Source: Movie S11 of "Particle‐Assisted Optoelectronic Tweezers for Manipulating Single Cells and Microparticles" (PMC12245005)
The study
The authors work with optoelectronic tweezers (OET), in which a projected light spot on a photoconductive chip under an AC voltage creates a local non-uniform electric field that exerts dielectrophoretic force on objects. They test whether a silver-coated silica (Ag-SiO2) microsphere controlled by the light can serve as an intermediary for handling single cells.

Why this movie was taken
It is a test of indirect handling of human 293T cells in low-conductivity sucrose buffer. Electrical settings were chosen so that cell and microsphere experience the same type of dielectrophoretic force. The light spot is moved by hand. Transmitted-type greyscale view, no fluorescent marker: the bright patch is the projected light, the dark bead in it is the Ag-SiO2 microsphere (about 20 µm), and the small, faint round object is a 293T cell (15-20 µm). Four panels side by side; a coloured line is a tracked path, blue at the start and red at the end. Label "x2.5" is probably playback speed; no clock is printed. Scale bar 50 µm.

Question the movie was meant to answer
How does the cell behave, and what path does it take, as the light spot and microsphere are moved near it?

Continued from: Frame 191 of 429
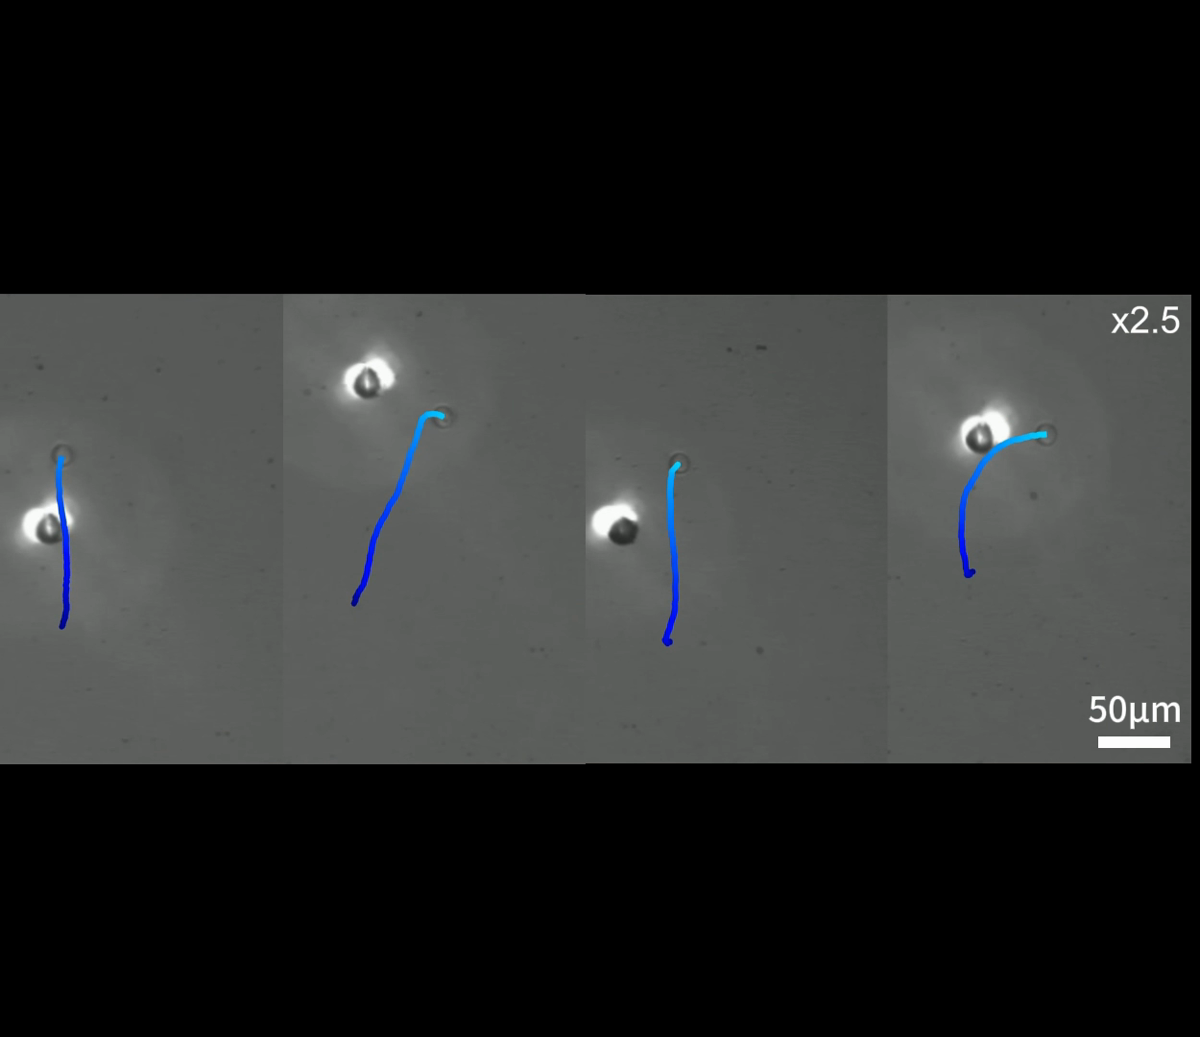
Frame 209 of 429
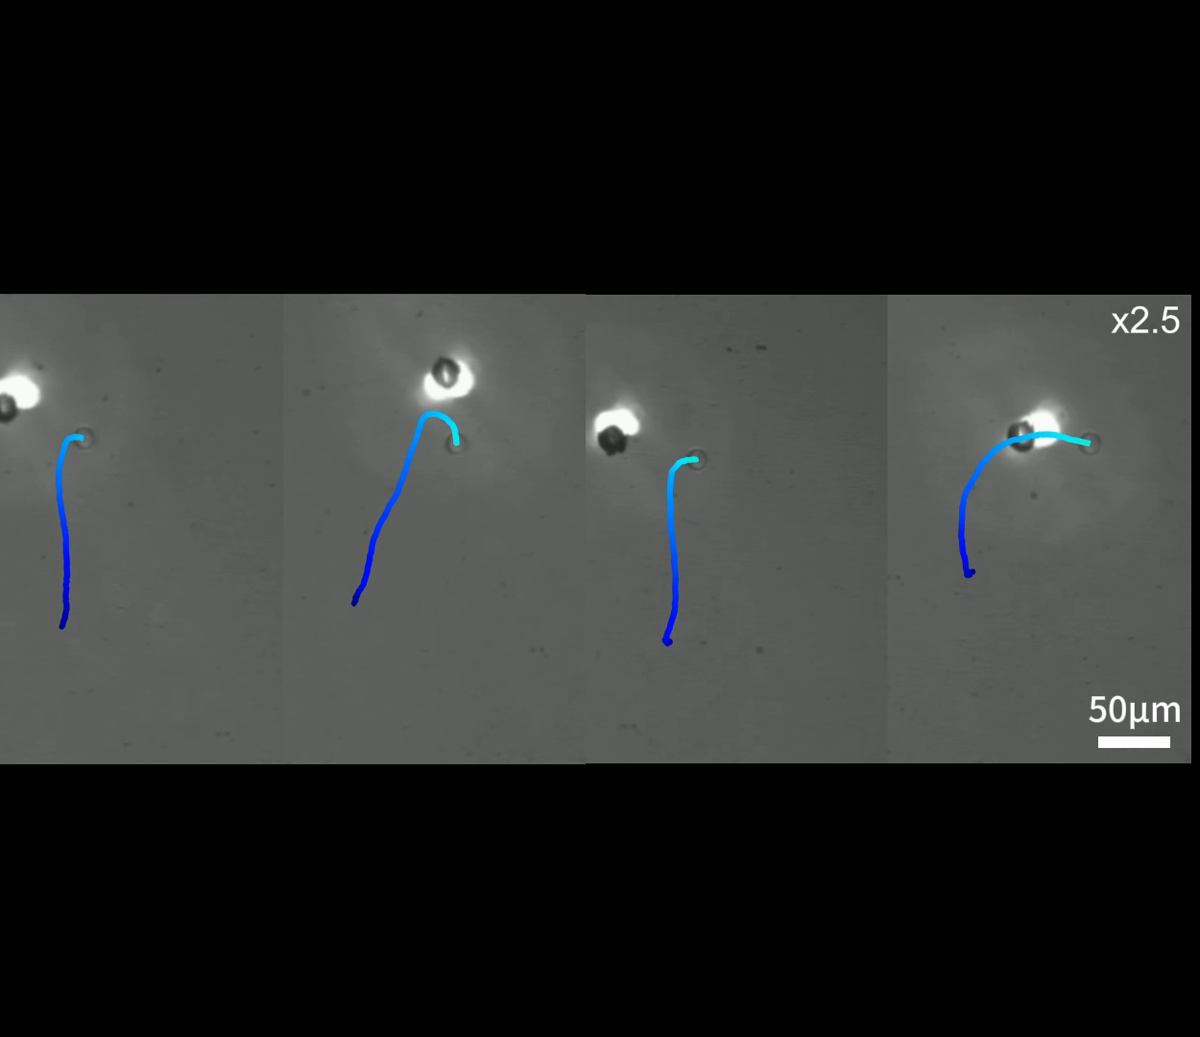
The cells are now being turned at will, because the side on which the bead sits sets the heading of each passive cell. The second cell is bent furthest: as its bead is carried across its path, the cell curves smoothly through about 20 µm and ends up travelling almost back the way it came, still about 50 µm away. The first cell advances, then slows to about half speed and turns sideways as its bead is carried around its flank at the edge of view. It never quite stops, and it speeds up again when light and bead return fully into view.

The third cell also turns nearly at right angles, creeping about 12–14 µm while its gap stays near 60 µm. That is the same slow pace as in its earlier stall, so the push is weak but not absent at this range. The fourth moves about 31 µm ahead of light that leads its bead. Since bare light attracts these cells at this setting (companion movie), that pull is outweighed here by the bead's repulsion, perhaps helped by outward flow. All four stay round.

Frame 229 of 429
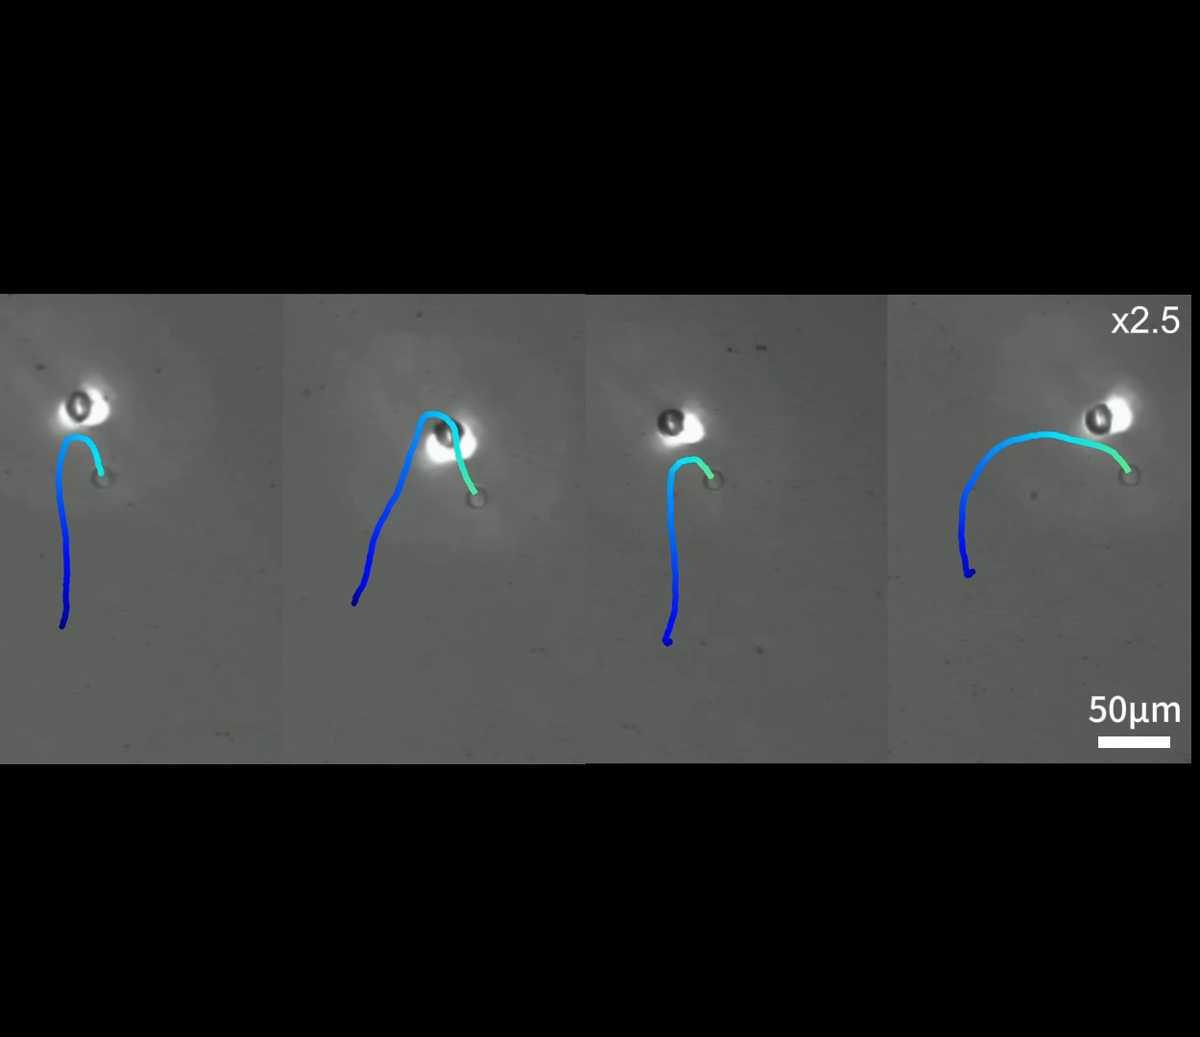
Repeated turns now send the cells partly back the way they came: the first, second and fourth travel about 31, 40 and 35 µm with final gaps of 45–53 µm. The fourth is especially telling, because its bead passes across and slightly away from the cell's new course, yet the cell bends onto that course. It is therefore not copying or being towed by the bead; it follows the rotating outward force. The second cell, pushed by an almost straight bead, slants steadily away along the bead-to-cell line.

The third cell barely moves while its bead is repositioned around it at about 58–64 µm with the light on the bead's outer side. It travels most of its roughly 19 µm once the light comes round to the cell-facing side and the gap falls to about 54 µm. Separation and the side on which the light sits probably both matter: light nearer the cell would polarise the cell itself more strongly, or add flow. Like-dipole repulsion remains probable, with light-driven flow not excluded. All four cells stay round, with no visible damage.

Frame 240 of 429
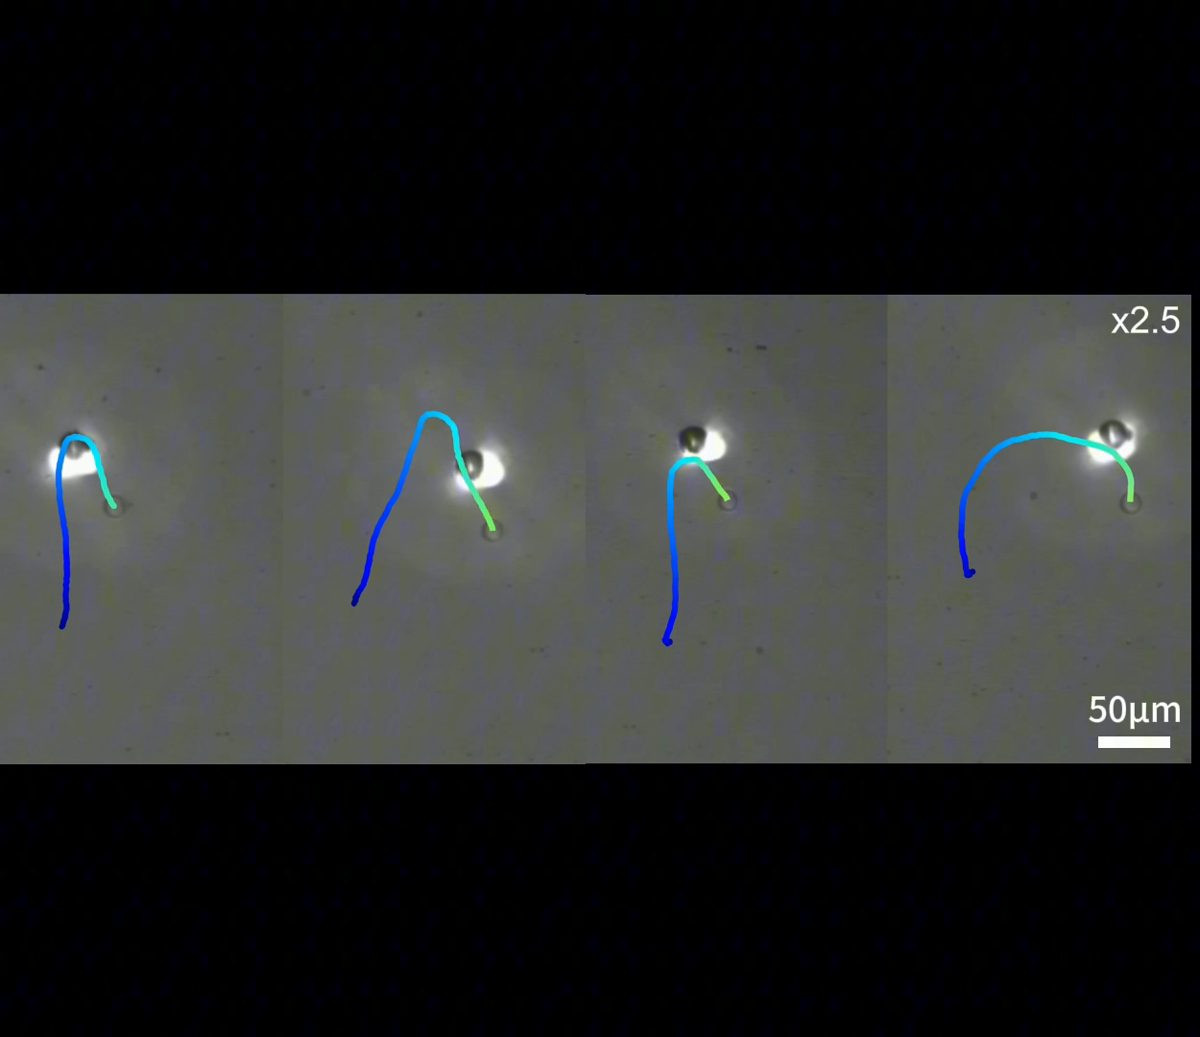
The push is now evenly balanced by drag in all four panels, so each cell glides steadily back the way it came without contact. The first two travel about 22–25 µm and the last two about 17–20 µm, with final gaps of 48–54 µm. The third cell's recovery is informative: with its bead held near 50 µm and the light on the near side, it now advances continuously, as expected if its earlier stall came from a wider gap and a light turned away.

The fourth cell filters its bead's motion. The bead crosses sideways, advances and then doubles back, while the cell finishes its turn and runs nearly straight, so it is repelled rather than dragged along. The first cell also slants away as its bead edges to the opposite side.

The third cell's heading fits the bead-to-cell line better than the line from the offset light, favouring bead-centred repulsion. The fourth's does not separate the two, so light-driven flow may still contribute. All four cells stay round.

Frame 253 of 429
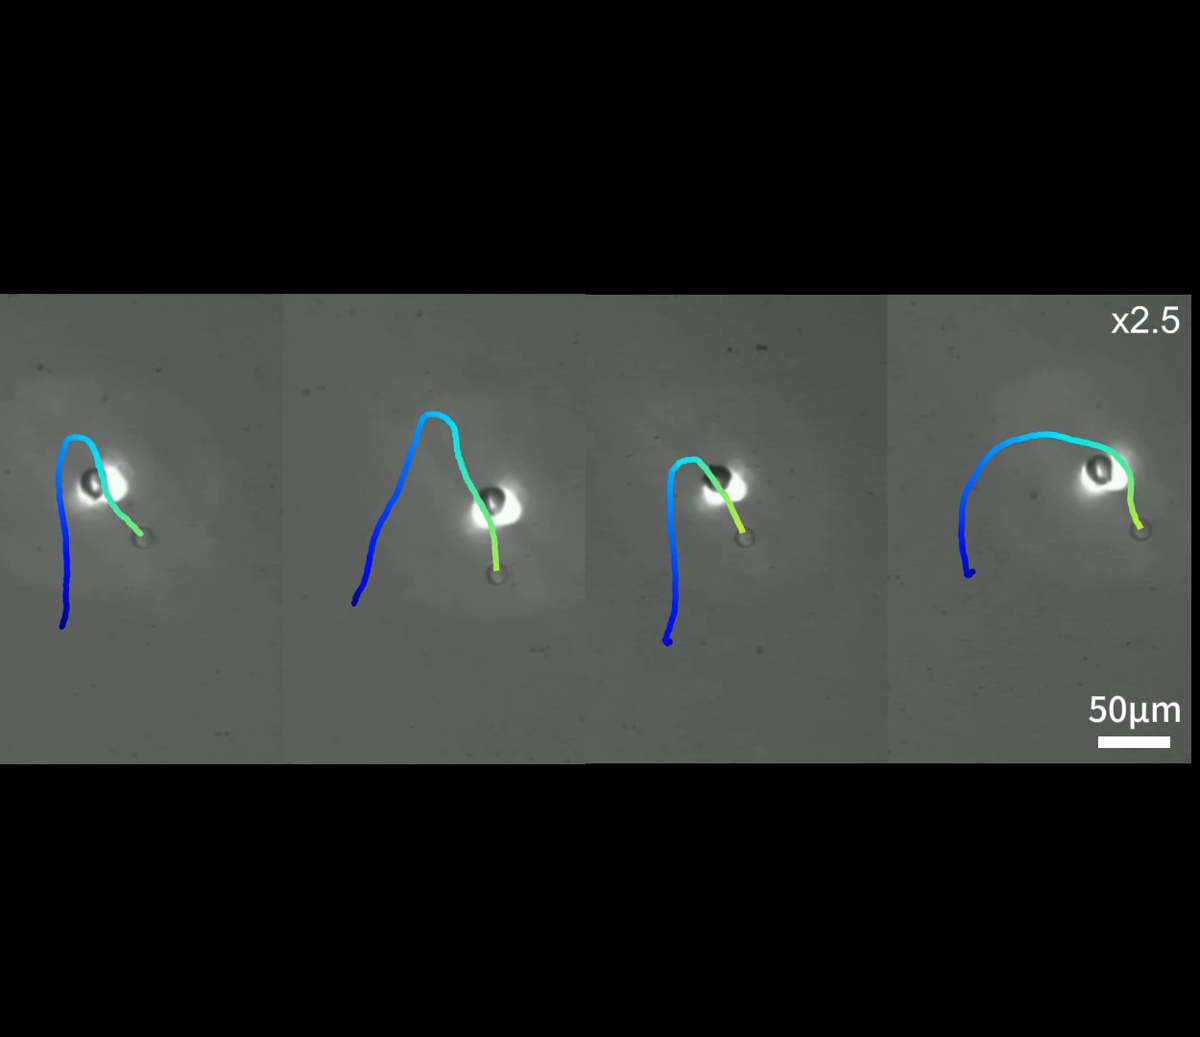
The cells keep gliding ahead of the beads without contact, and small sideways shifts of a bead are now enough to trim a cell's course. The fourth cell shows this best: its bead advances about 27 µm while edging to one side, and the cell veers to the other, travelling about 21 µm. Opposite sideways motion argues against both towing and a uniform shared current, and fits a passive body following an outward force.

The second cell gives the complementary result. As its bead swings in directly behind it, the cell abandons its slant and straightens, moving about 30 µm. The first cell bends further outward over about 29 µm, and the third runs nearly straight for a similar distance. Final gaps remain about 46–53 µm, so push and viscous drag are still roughly balanced.

Like-dipole repulsion remains the probable cause. Headings of all four cells lie within about 5° of the bead-to-cell line and mostly farther from the light's, so a purely light-centred flow fits less well, though some flow is not excluded. All four cells stay round.

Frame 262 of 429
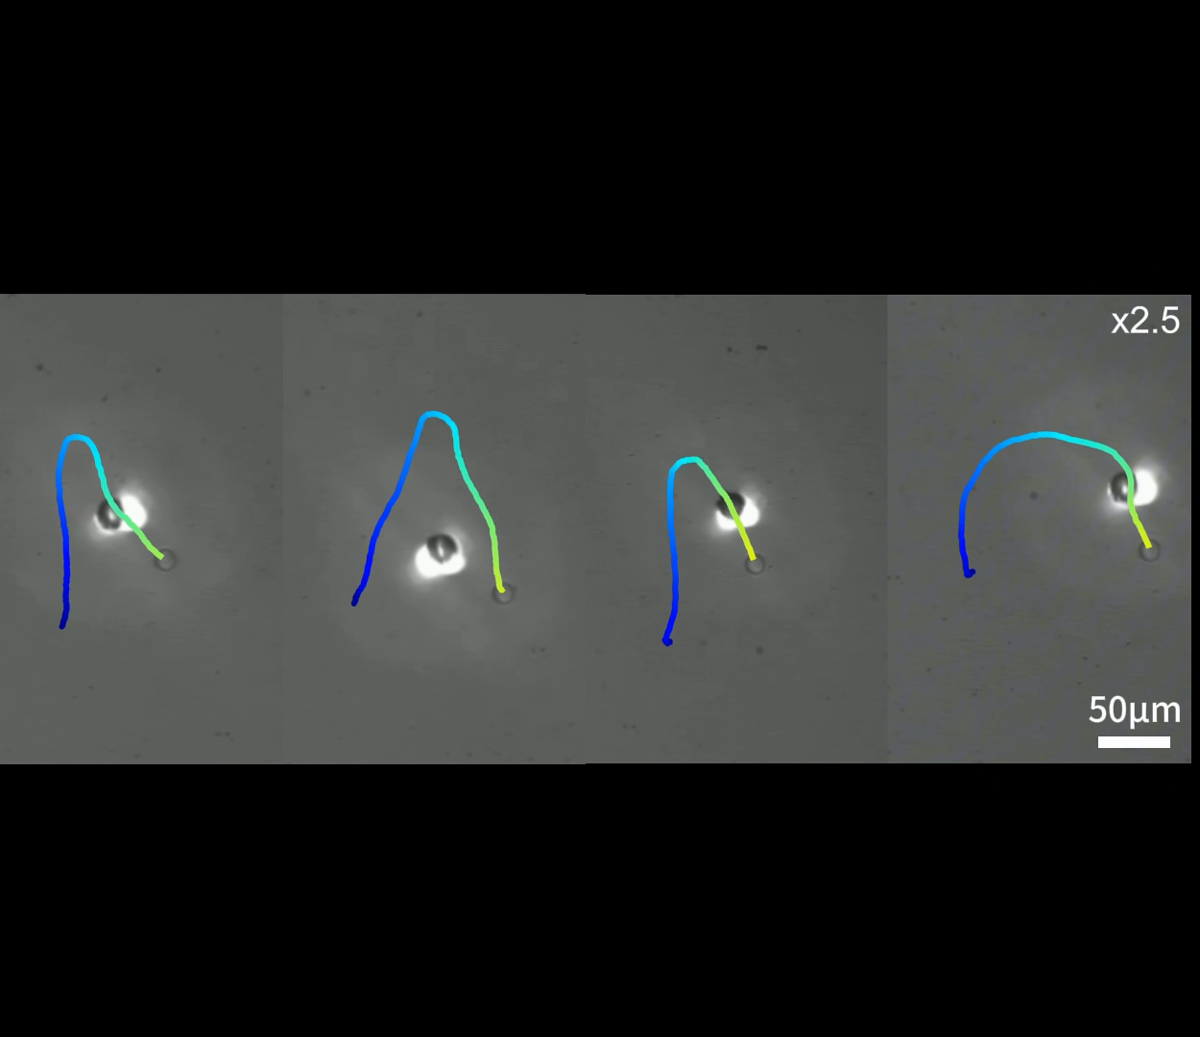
The beads are now being repositioned for another turn, most clearly in the second panel. Light shifts to the opposite side of that bead and draws it about 47 µm diagonally to the cell's flank, again supporting attraction of the bead to lit field. The cell slows as the bead leaves its track and veers away, covering only about 13 µm and ending 53–55 µm from the bead. Its weak response despite fast bead travel shows it is not towed; moving the bead aside probably turns the force and briefly leaves less push against viscous drag.

The first, third and fourth cells are still pushed ahead, by about 22, 20 and 16 µm, with gaps of about 44–51 µm. The third cell's heading, by contrast with earlier, lies closer to the line from its light than from its bead, and the first cell's does not separate them, so bead-centred dipole repulsion remains probable but light-driven flow could still contribute. All four cells stay round, so the push produces no visible deformation.

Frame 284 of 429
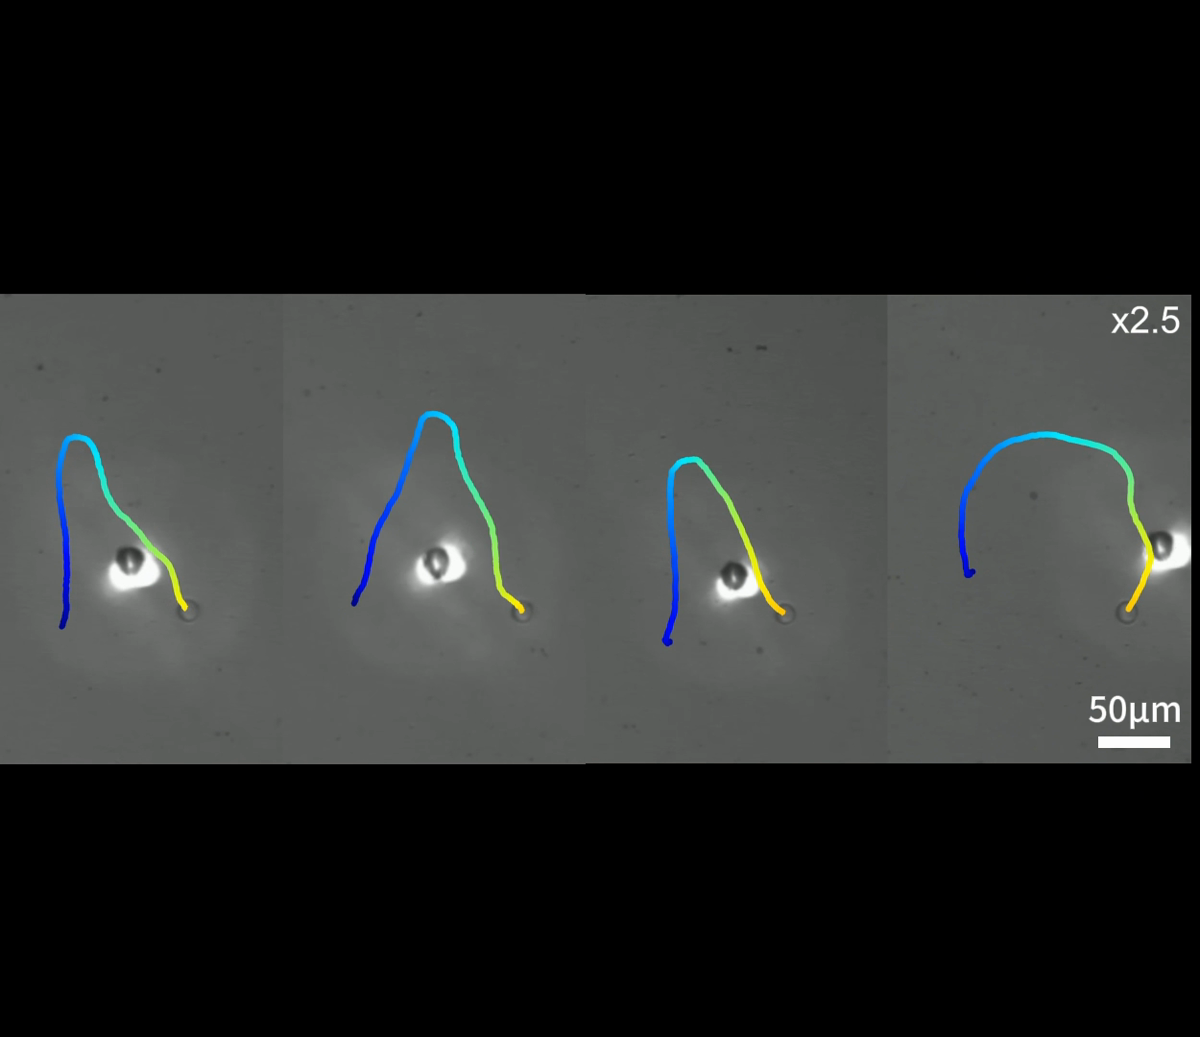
The cells are turned again as light and bead are moved to a new side of each one, and the second cell now shows the push fading. Its bead barely moves for most of the interval, yet the cell keeps edging away by about 18 µm, ever more slowly, widening the gap from 53 to about 69 µm. With negligible inertia, it cannot be coasting, so a weak outward force or flow probably reaches this far while the light sits on the cell-facing side of the bead.

The fourth bead crosses to the cell's opposite flank, and the cell reverses its sideways motion, travelling about 45 µm. Its new heading follows the swing of the bead to the new flank. The first cell bends as its bead swings across, then bends back as it returns. The third bead runs almost straight for 48–50 µm, but its cell slants away for about 40 µm, keeping a gap near 44–46 µm and a heading much closer to the bead's line than to the light's. That again modestly favours bead-centred dipole repulsion, with radial flow still possible. All four cells stay round.

